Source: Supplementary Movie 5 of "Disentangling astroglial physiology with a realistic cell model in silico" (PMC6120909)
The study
The authors build a computer model of astrocytes (ASTRO, running in NEURON) and constrain it with recordings from real cells, including two-photon calcium imaging in living mice.

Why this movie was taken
It records spontaneous astroglial activity in vivo, for comparison with calcium dynamics in the model. Somatosensory cortex of an anaesthetised C57BL/6 mouse, imaged by two-photon microscopy through a cranial window, 50-250 µm below the surface; no stimulus is described. Astroglia express the membrane-tethered calcium indicator LckGCaMP6f from a GfaABC1D viral vector (brighter when calcium rises). Single panel, shown in false colour, apparently dark blue/purple for low and yellow/white for high signal; no colour key is given. SR101 was also used to label astroglia, but no separate red channel is apparent. Frame width 240 µm. The printed clock runs from 0 to 24.9 s over 499 frames, about 0.05 s per frame; the methods list slower rates (0.5-2 Hz), so the acquisition rate is uncertain.

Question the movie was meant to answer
How does the calcium signal in cortical astroglia behave over space and time without applied stimulation?

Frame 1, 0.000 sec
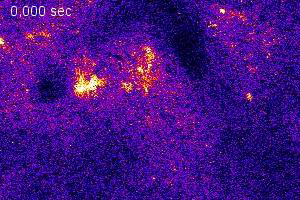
Cortical astroglia fill this tissue with territories a few tens of micrometres across, each a soma with branches and a sponge of very thin processes that contact synapses and wrap vessels. Their calcium is normally kept low by pumps. In other work, it rises through IP3-triggered release from the endoplasmic reticulum, entry across the plasma membrane and mitochondrial efflux, while gap junctions link neighbouring cells. The Lck anchor holds GCaMP6f at the plasma membrane, so the thin, membrane-rich processes contribute strongly to the signal. With no stimulus described, the movie asks where calcium rises on its own, how long each rise lasts, and whether it stays local or spreads.

At the start, strong signal is confined to a few places: a compact patch about 25 µm across, a more broken, elongated cluster about 40 µm long beside it, and scattered spots only micrometres wide. The patches could be parts of one or two astrocytes with raised calcium, and the spots probably processes; one frame cannot separate high calcium from dense indicator expression. Most of the surrounding neuropil is dim, consistent with low resting calcium or sparse labelling. The dark elongated band and rounded gap, each roughly 20 µm wide, are probably blood vessels, which lack the indicator.

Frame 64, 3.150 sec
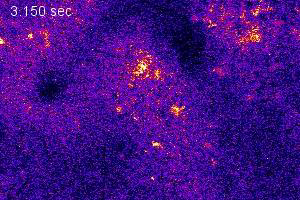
Astroglial calcium is rising and falling in local patches, each on its own schedule. The compact patch beside the rounded vessel breaks up by 0.5 s and is nearly gone by 1 s, while the cluster near it stays active and the vessel keeps its place. That argues against focus drift and settles the earlier doubt: this patch was a calcium rise, not just dense indicator. Calcium there was probably pumped back into the endoplasmic reticulum, extruded and diluted by diffusion.

The persistent cluster fires in sequence: its lower end peaks at about 0.65 s, then a site about 30 µm away at its upper end ignites at 1.05 s and becomes a saturated focus about 18 × 22 µm at 1.25 s, the strongest rise so far, before falling back by 1.6 s. A relay from processes to a soma or thick branch could give this order, though microdomains taking turns would look the same. Across the elongated vessel, another region flares at 2.1 s and has largely faded by 2.6 s, with no front linking it to the others. Micrometre-sized spots, probably thin processes, also come and go. If acquisition was slower than the clock implies, real durations are longer.

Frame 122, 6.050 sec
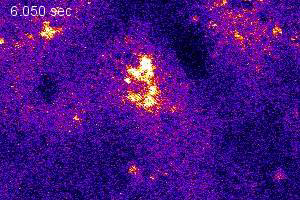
The central astroglial cluster now recruits its microdomains together, and its lower part leads. Its LckGCaMP6f signal dims to scattered sites by 4.6 s and rises modestly in the upper part at 5.1 s. A saturated lobe about 15 µm across then ignites lower down at 5.55–5.65 s, and activity covers about 26 × 40 µm by 5.8 s, the widest rise there so far. The upper end saturates last, by 6.05 s, repeating the lower-then-upper order seen near the start. That strengthens the case for short-range spread, probably calcium-induced release through IP3 receptors, though near-simultaneous inputs to separate processes would look similar. In sensory-driven cortex, branch activity likewise precedes a somatic surge [PMC11649242]. A separate site ~60 µm below the upper end is active from about 3.3 to 4.3 s.

Below the rounded vessel, a complete event runs its course: a spot a few micrometres wide at 4.1 s grows into a ~20 µm patch by 5.1 s, fades to a haze by 5.55 s and is nearly gone by 6.05 s. Calcium across the elongated vessel peaks around 5.1–5.55 s and breaks up just as the central cluster peaks, so the regions keep separate schedules. By 6.05 s the rounded vessel's profile is starting to narrow while the elongated one holds its shape, so a shift of the whole field is unlikely to explain it.

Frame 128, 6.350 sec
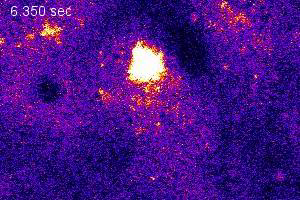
The upper part of the central astroglial cluster has switched from patchy microdomain activity to one large calcium surge, while the lower part drops out. A compact, saturated core about 15 µm across at 6.1 s fills in and enlarges to roughly 30 × 35 µm by 6.35 s. This size fits a soma with its proximal branches, or much of one astrocyte's territory. Growth in every direction suggests regenerative release, probably through IP3 receptors, with each release site recruiting its neighbours. Because the core is saturated, however, a uniform rise crossing the display ceiling would also look like spread. The apparent edge speed, near 30 µm/s, depends on the uncertain clock.

The lower microdomains dim within about 0.15 s, so the joint recruitment I described earlier was brief and the two halves are separately controlled. Around the rounded vessel, a thin crescent brightens along the wall at 6.15 s and fades by 6.25 s, the clearest endfoot-like signal so far. The vessel's dark profile has meanwhile shrunk from about 20 to 16 µm. Constriction fits, but signal rising in the wall or a local tilt of the tissue would also narrow it. The other regions do not join the surge.

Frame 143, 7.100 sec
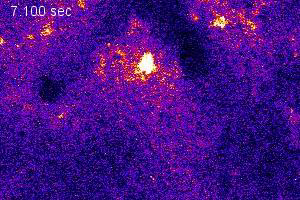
The central astrocyte's calcium surge spreads from its core into selected branches, then collapses inward. By 6.5 s an arm over 20 µm long has lit up alongside the elongated vessel, stretching the active zone to about 60 µm; processes on the opposite side brighten over 6.5–6.85 s. This core-first order supports regenerative IP3-receptor release, while uneven recruitment suggests that branches differ in excitability or receptor density.

From 6.6 s the branches fade, and by 7.1 s a saturated core of about 12 × 17 µm remains in a patchy halo. That is soma-sized, so the earlier compact surge was more likely soma plus proximal branches than a whole territory. Thin processes, with more membrane per volume, probably clear calcium faster, although saturation hides the core's own decline.

Active processes outline two unlabelled profiles 6–7 µm across, possibly capillaries or small cell bodies; the arm forms a complete ring around one. At 6.7 s a thin line also lights up on the elongated vessel's wall, as an endfoot would. The rounded vessel stays narrow until about 6.65 s and is back to ~20 µm by 7.1 s, so its narrowing matches the surge in time, which does not show that one caused the other. Across the elongated vessel, a patch brightens by 7.1 s without a connecting front.

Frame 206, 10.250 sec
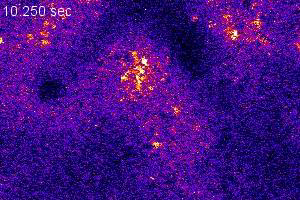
Astroglial calcium leaves its surge state and returns to scattered microdomain activity. The central soma-sized core is no longer saturated by 7.4 s, soon after its branches faded, so the slower clearance I inferred for the core was at most brief. Microdomains persist there at lower intensity, then by 10.25 s form a patchy cluster about 27 × 37 µm without regaining the solid core. Incomplete store refilling or inactivated IP3 receptors could limit this recovery.

Across the elongated vessel, a ~15–20 µm patch at 7.6 s reaches its widest, about 27 × 35 µm, at 7.7 s. It shrinks by 7.95 s, re-brightens at 8.15 s and fragments by 8.7 s, so release there is renewed before it ends. Separate spots up to ~35 µm away are already active at 7.6 s, so no single front explains them. Below the central cluster, one spot appears at 8.7 s, is faint at 9.2 s and returns at 10.25 s, suggesting a recurrent release or entry site.

The core stayed high for about 25 frames: 1.2 s by this clock, but roughly 12–50 s at the listed rates. In anaesthetised rat cortex, somatic calcium spikes last about 25 s [PMC387267], so the slower rate is more plausible.

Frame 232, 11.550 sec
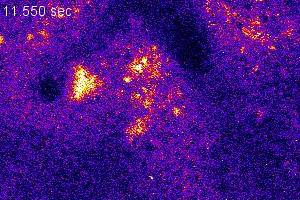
The central astrocyte rebuilds a compact saturated focus about 10 µm across by 10.65 s, so the limited recovery I noted at 10.25 s was only temporary: its stores had probably refilled enough to release again. An arc ~30 µm below it then ignites at 11.0 s and peaks almost together with the core at 11.1–11.15 s. Sites ~50 µm away follow by 11.35 s, while the core itself breaks up. This order fits calcium-induced release relayed between microdomains, although the near-joint peak of core and arc and the patchy path also allow independent inputs.

Beside the rounded vessel, a new calcium rise is only faint spots at 11.1 s, a compact ~13 µm patch by 11.2 s, and ~20 × 25 µm at 11.5–11.55 s, its flat side facing the vessel. This matches the neighbourhood of the patch active at the start, suggesting a region that can fire repeatedly. A gap of about 10 µm separates it from the vessel, so a soma or branch nearby fits better than an endfoot on the wall. Spots reaching toward it from the central cluster at 11.1–11.25 s hint at coupling, but no continuous front joins them. Across the elongated vessel, microdomains brighten around 10.7 s, broaden and dim separately.

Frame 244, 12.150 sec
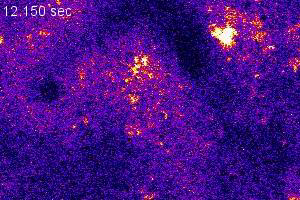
Two regions near the vessels trade places: the calcium rise beside the rounded vessel ends as another begins across the elongated vessel. The first loses its solid form by 11.65 s, spreads a patchy extension away from its upper end by 11.75 s, and is almost gone by 12.15 s, probably through pumping and diffusion. Its last signal is a narrow strip on the vessel-facing side, suggesting slower clearance or longer release there. A separate spot a few micrometres wide flashes below the patch at 11.75–11.9 s as the patch dims, so it probably has its own calcium source.

Across the elongated vessel, microdomains brighten first. A compact ~10 µm spot then appears about 10 µm from the wall by 11.95 s and grows into a ~20 µm saturated patch by 12.15 s. It lies ~20 µm from the earlier active sites with no front between them, so local ignition by IP3-dependent release, perhaps in a soma or large branch, fits better than simple spread.

The central astrocyte stays in microdomain mode: its lower arc dims by 11.75 s, then partly relights at 11.85–11.95 s, supporting recurrent local sites.

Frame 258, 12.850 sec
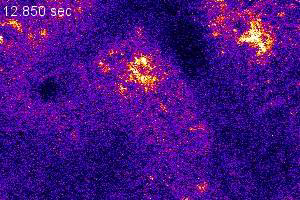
Across the elongated vessel, astroglial calcium activity shifts away from the wall. The vessel-side patch keeps growing to about 22 × 26 µm at 12.35 s, then shrinks to a strip about 11 × 17 µm by 12.5 s and is mostly gone by 12.75 s. Microdomains ~25 µm farther out, already active while that patch was strong, strengthen as it fades and merge into a bright ~25 µm patch by 12.85 s. A relay by IP3 or calcium could link the two, perhaps within one cell or through gap junctions. But the head start of the outer sites and the lack of a bright front between them fit separate triggering equally well.

The central astrocyte builds again, from a small cluster to a patchy ring ~25 µm across around a dim centre of several micrometres. This could be membrane-tethered LckGCaMP6f outlining a soma, or processes wrapping an unlabelled cell or capillary. A site ~35 µm away brightens at 12.4–12.6 s and fades before the ring completes, and the lower microdomains largely quiet, so local activity remains independently timed.

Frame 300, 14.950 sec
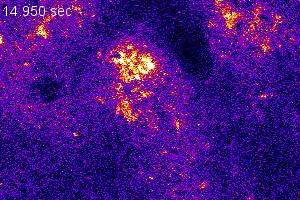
Across the elongated vessel, the astroglial calcium rise reaches near-territory size and then ends. The patch peaks at 13.05 s, is still roughly 40 µm across at 13.2 s, and is only scattered microdomains by 13.45–13.55 s, its bright middle lasting longest. Such rapid loss over the whole patch suggests that release stopped throughout, probably by IP3-receptor inactivation, while pumps cleared calcium. That clearance takes at most seven frames: 0.35 s by the clock, but 3.5–14 s at the listed rates.

The central astrocyte's ring dissolves by 13.2 s, weakening my reading of it as a soma outline. The elongated vessel's profile shortens to a rounded end from 13.1 to 13.75 s, but the rounded vessel does not change, so the cause is probably local rather than a focus shift of the whole field. Activity then rearranges, sending a patchy arm downward, until a saturated ~30 µm patch reforms by 14.95 s with a separate active site below. Its repeated rebuilding suggests refilling stores and recovering receptors.

About 55 µm from the core, another site ignites at 13.55 s, spreads sideways by 13.9 s and is gone by 14.6 s. It peaks before the core does, so the core's latest surge did not trigger it.

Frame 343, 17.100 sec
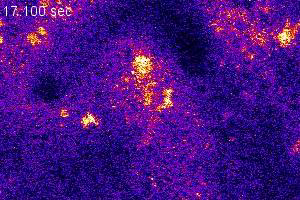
The central astrocyte's calcium surge collapses, and activity re-forms around one fixed site. As the surge peaks, the site ~50 µm away that fired at 13.55 s refires at 15.05 s and fades by about 15.45 s; this time it follows the core, though no lit path joins them. The ~30 µm patch breaks into fragments and a separate lower arc by 15.3 s; by 16.0 s most outer microdomains are quiet while the part nearest the elongated vessel stays active. That part regains a compact focus about 14 × 17 µm by 16.4 s and remains near-saturated at 17.1 s. A soma or thick proximal branch, probably with abundant endoplasmic reticulum, would explain this persistence. Patchy activity below it appears at 16.75 s and becomes a narrow strand by 17.1 s, consistent with release recruited along a branch, while a site ~35 µm away probably lights up independently.

Below the rounded vessel, a ~13 µm patch and a smaller spot appear after 16.75 s, with no active path from the core, favouring local triggering. Across the elongated vessel, a focus flares at 16.0 s and dims by 16.4 s; another, ~50 µm away, strengthens by 17.1 s near sites already active at 15.65–16.0 s, again suggesting recurrent microdomains.

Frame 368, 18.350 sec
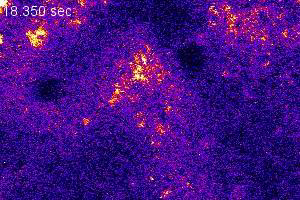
The central astrocyte redirects its activity from one branch region to another. The strand and the site I called independent join into a patchy band by 17.3 s, so they may share a source, then dim by 17.5 s as the core loses its compact form. Microdomains then strengthen along an arm on the opposite side, reaching ~35 µm by 17.95 s. At 18.35 s a faint line continues toward a spot below the rounded vessel, where the patch had faded by 17.5 s. That patch may therefore belong to this astrocyte's branch, weakening my case for purely local triggering. Alternating arms suggest branch-specific release and recovery.

Near the elongated vessel's lower end, a ~15 µm process flares at 17.4–17.5 s and fades by 18.15 s. Another spot ~55 µm from the core ignites at 17.7 s, broadens by 17.95 s and dims, fitting a local microdomain event. Above the rounded vessel, a small site flares briefly at 17.5 s and its neighbour, ~45 µm from that vessel, brightens slowly throughout, so some processes hold calcium up far longer than others.

From about 18.1 s the elongated vessel's profile shortens to a rounded end, as it did at 13.1–13.75 s, while the rounded vessel keeps its size. A local change in that vessel or its wall fits better than a focus shift of the whole field; constriction is possible but not shown.

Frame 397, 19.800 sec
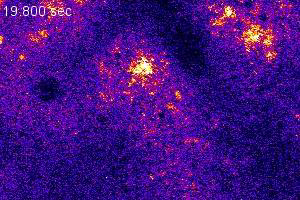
The central astrocyte fires again from its fixed core while its branches take turns. The arm toward the rounded vessel is mostly dim by 18.6 s, but the spot beyond it persists to 18.85 s, so that site sustains its own calcium rise. The core fills to ~25 µm by 19.1 s, fragments by 19.55 s and regains a saturated ~17 µm focus at 19.8 s. Such quick re-ignition suggests that only part of its store empties each time, or that neighbouring release sites alternate. Microdomains below flare at 18.85–19.1 s, and an arc ~30–40 µm to the side at 19.1–19.55 s, without a front from the core. The long-lasting site above the rounded vessel peaks near 18.7 s and ends by 19.7 s.

Across the elongated vessel, two foci a few micrometres wide appear by 19.3 s and a ~12 µm focus flares at 19.45–19.55 s. A ~15–20 µm patch ignites between these sites by 19.75–19.8 s, ~20 µm from one and ~25 µm from the other; short-range IP3/calcium relay could explain it, but so could its own trigger.

The elongated vessel regains its full profile by about 19 s. Because the rounded vessel barely changed meanwhile, a whole-field focus shift is unlikely to explain the arm's dimming.

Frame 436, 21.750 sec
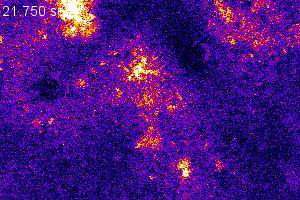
Several astroglial regions now fire in quick succession, the largest in tissue that was only patchy before. Between the two vessels, a focus at the frame edge at 21.4 s becomes a saturated patch over 30 µm wide by 21.75 s. This is probably another astrocyte's soma and proximal branches in a regenerative IP3-receptor surge. No continuous front reaches it from the central cell, though its source may lie outside the frame.

The central astrocyte sends activity down one branch region. A lower lobe ~25–30 µm below the core peaks at about 21.25 s, in the same place that led earlier surges; as it dims, a patch ~60 µm from the core strengthens. Because that patch was faintly active at 21.1 s, relay may have amplified it rather than started it. About 90 µm away, a site ignites by 20.6 s, before this path lights up, so it fired locally and stays active.

The arm toward the rounded vessel relights by 21.4 s, then fades, supporting recurrent branch release. Across the elongated vessel, a ~22 µm surge at 20.7–20.8 s gives way to scattered microdomains by 21.1 s, suggesting rapid release shutdown.

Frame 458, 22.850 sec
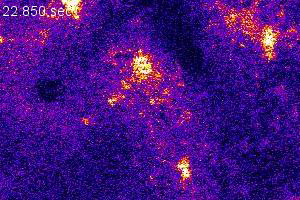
The astrocyte between the vessels winds down its surge gradually: its saturated patch shrinks from over 30 µm wide to roughly 15–19 µm at the frame edge by 22.85 s. Its outer processes clear first, as in the central cell's earlier surge, so its soma probably lies at or beyond that edge.

The central astrocyte's lower lobe and ~60 µm patch are gone by 22.1 s. Separate sites ~40–55 µm from the core then light up, peaking at 22.2–22.3 s, and another ~30 µm away in a different branch region follows by 22.5 s. The core, dimmer at 22.5 s, refills from 22.6 s, is ~20 µm and brightest at 22.7–22.75 s, and is a compact ~16 µm focus by 22.85 s. Its refiring therefore came after these events and did not start them; they fit locally timed release or entry. The site ~90 µm away dims at 22.1–22.3 s without returning to its resting level and recovers in place by 22.5 s, so its calcium rise is sustained but fluctuating, as repeated release on a raised background would give.

Across the elongated vessel, a ~12 × 25 µm process or soma ignites between 22.75 and 22.85 s beside active microdomains, which may have primed it.

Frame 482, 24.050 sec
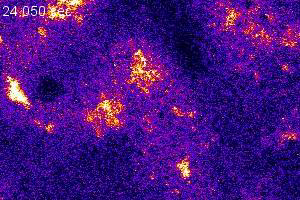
Local calcium rises end and restart across several astroglial regions, at different rates. Across the elongated vessel, the newly ignited process or soma grows to ~25 × 30 µm by 23.05 s, then shrinks to a smaller focus and becomes scattered microdomains by 23.85 s. Its slower decline than growth fits brief release followed by pumping.

Beside the central core, an arm flares at 23.15–23.35 s as a ring around an unlabelled profile 6–7 µm across, and is mostly gone by 23.65 s. It is the same arm and profile that lit up at 6.5 s, and again a thin line brightens on the elongated vessel's wall, at 23.35 s. A branch that wraps a capillary and ends on the larger vessel would fit, but without a vessel dye the profile could be a small cell body. The core outlasts the arm, then loosens by 24.05 s as a ~30 µm patch forms ~45 µm away. Small spots there from 23.65 s suggest microdomains that recruited neighbours, without a front from the core.

A saturated, ~25 µm-long strip ignites between 23.95 and 24.05 s, about 10 µm from the rounded vessel's wall, so it is a process or small soma near the vessel rather than a clear endfoot.

Between the vessels, the surge neither ends nor regrows: it holds a plateau at the frame edge. The ~90 µm site stays active throughout. The elongated vessel's profile is briefly altered again around 22.9–23.3 s.

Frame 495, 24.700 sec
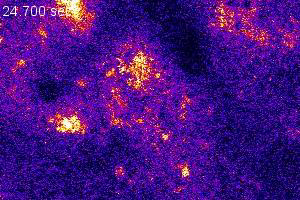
Calcium activity passes between neighbouring branch regions of the central astrocyte, with better evidence for relay than most earlier pairs gave. The ~30 µm patch keeps growing to 24.2–24.25 s and sends an arm toward the tissue below the rounded vessel. As the patch fades from 24.4 s, the arm's tip stays active, elongates by 24.6 s and becomes a saturated patch ~25 × 15 µm by 24.7 s. Calcium or IP3 from the arm probably set off fresh release there. This site has fired before, though, and a separate spot at its edge was already active, so local triggering remains possible.

The strip near the rounded vessel shrinks steadily and is essentially gone by 24.6–24.7 s, as clearance overtakes release. Microdomains below the core form a beaded strand around 24.4 s, probably along a branch, then fade.

The core stays active throughout. Between the vessels the surge regrows from about 24.5 s and roughly doubles its active area by 24.65 s, so that region is not simply winding down. The ~90 µm site persists as a smaller focus. Unstimulated activity therefore remains a patchwork of recurrent local rises, some apparently coupled, without a field-wide wave.

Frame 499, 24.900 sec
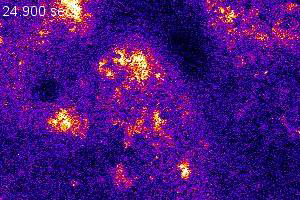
The central astrocyte's core reignites sideways as the movie ends. Small sites ~20–25 µm from it, on the side facing the rounded vessel, strengthen by 24.8–24.85 s. The gap then partly fills by 24.9 s, giving a patchy arc ~45–50 µm long. Because the outer sites were active before the bridge formed, neighbouring release sites recruiting one another fits better than a wave from the core.

Below the core, microdomains brighten in clusters, and the strongest focus shifts ~10 µm toward it as an adjacent spot fades, possibly a short relay. A small site ~90 µm below the core grows into a ~15 µm streak, while the bright site beside it persists.

The patch below the rounded vessel broadens, then loses its saturated centre by 24.9 s, so clearance is probably overtaking release. The surge between the vessels also draws back slightly. Tissue beyond the elongated vessel's lower end stays mostly quiet, through low activity or sparse indicator.

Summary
Astroglia probably release calcium from endoplasmic reticulum through IP3 receptors, with some entry across the membrane, then clear it with pumps. LckGCaMP6f reports this along soma and process membranes, though the movie does not identify the sources. Activity began as a few patches (0–1 s) that faded on separate schedules, and the central astrocyte's core first saturated at 1.25 s. Its largest surge began in a lower lobe (5.55 s), reached the core (6.05 s), spread into selected branches (6.5 s) and collapsed back to a soma-sized focus by 7.1 s. The cell later alternated between scattered microdomains and renewed activity at roughly the same core (10.65–11.1, 14.95, 17.1, 19.8, 22.75 and 24.9 s). Elsewhere, patches rose and ended near both vessels (11.5–13.5 s), a probable second astrocyte surged between them (21.75 s), held a plateau and regrew from 24.5 s, and a site ~90 µm from the core stayed active from 20.6 s. At 24.05–24.7 s one patch extended an arm whose tip became a new patch, possibly a relay. No field-wide wave appeared.

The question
The movie answers this partly. Spatially it is clear: unstimulated calcium rises range from micrometre-sized spots to patches of 30–40 µm or more, mostly local and asynchronous. The compact core at 7.100 s, patchy rebuilding at 14.950 s, and several separately active regions at 21.750 and 24.900 s show this. Sites recur, and short-range spread is plausible (5.55–6.5 and 24.05–24.7 s), but independent triggering often fits too. Timing is unresolved. The core's main surge lasts about 25 frames, 1.2 s by the clock but 12–50 s at the listed rates. The clock is probably too fast: the companion recording from awake mice is stamped at 0.79 s per frame, and somatic calcium spikes in anaesthetised rat cortex last about 25 s [PMC387267]. Saturation hides peaks, one plane misses connections in depth, and the movie cannot identify calcium sources or cell boundaries.

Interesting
The central core repeatedly reignites in one place, and in its two strongest rises a lower lobe fired first (0.65 then 1.25 s; 5.55 then 6.05 s). Work on sensory responses found that branch activity precedes a somatic surge, which needs type-2 IP3 receptors [PMC11649242]. The order is clear here; the mechanism is a guess, and at 11.1 s core and lobe peaked almost together. Longer recordings with a soma marker, comparing wild-type and IP3R2-knockout mice, would test it.

Branches lose signal before the core at 6.6–7.1 s, and the surge between the vessels shrinks inward by 22.85 s. Higher surface-to-volume ratio could speed clearance in thin processes. I am moderately sure of the order, but saturation could exaggerate it. Unsaturated volume imaging, with pump block and the ASTRO model, could separate clearance from prolonged release.

Some signals hug vessels: a crescent on the rounded vessel's wall (6.15 s), and a ring around a 6–7 µm unlabelled profile with a thin line on the elongated vessel's wall, seen at 6.5–6.7 s and again at 23.15–23.35 s. These are the best endfoot candidates; the larger patches near vessels lie roughly 10 µm from the walls. The rounded vessel's profile narrowed from about 20 to 16 µm during the main surge (about 6.0–6.65 s) and recovered by 7.1 s. The elongated vessel's profile changed on its own at 13.1–13.75, 18.1–18.9 and 22.9–23.3 s. Because the two vessels change separately, a simple whole-field focus shift is unlikely, but one coincidence does not show that calcium altered vessel diameter. A plasma dye, an endfoot marker and simultaneous measurement of diameter would test this.

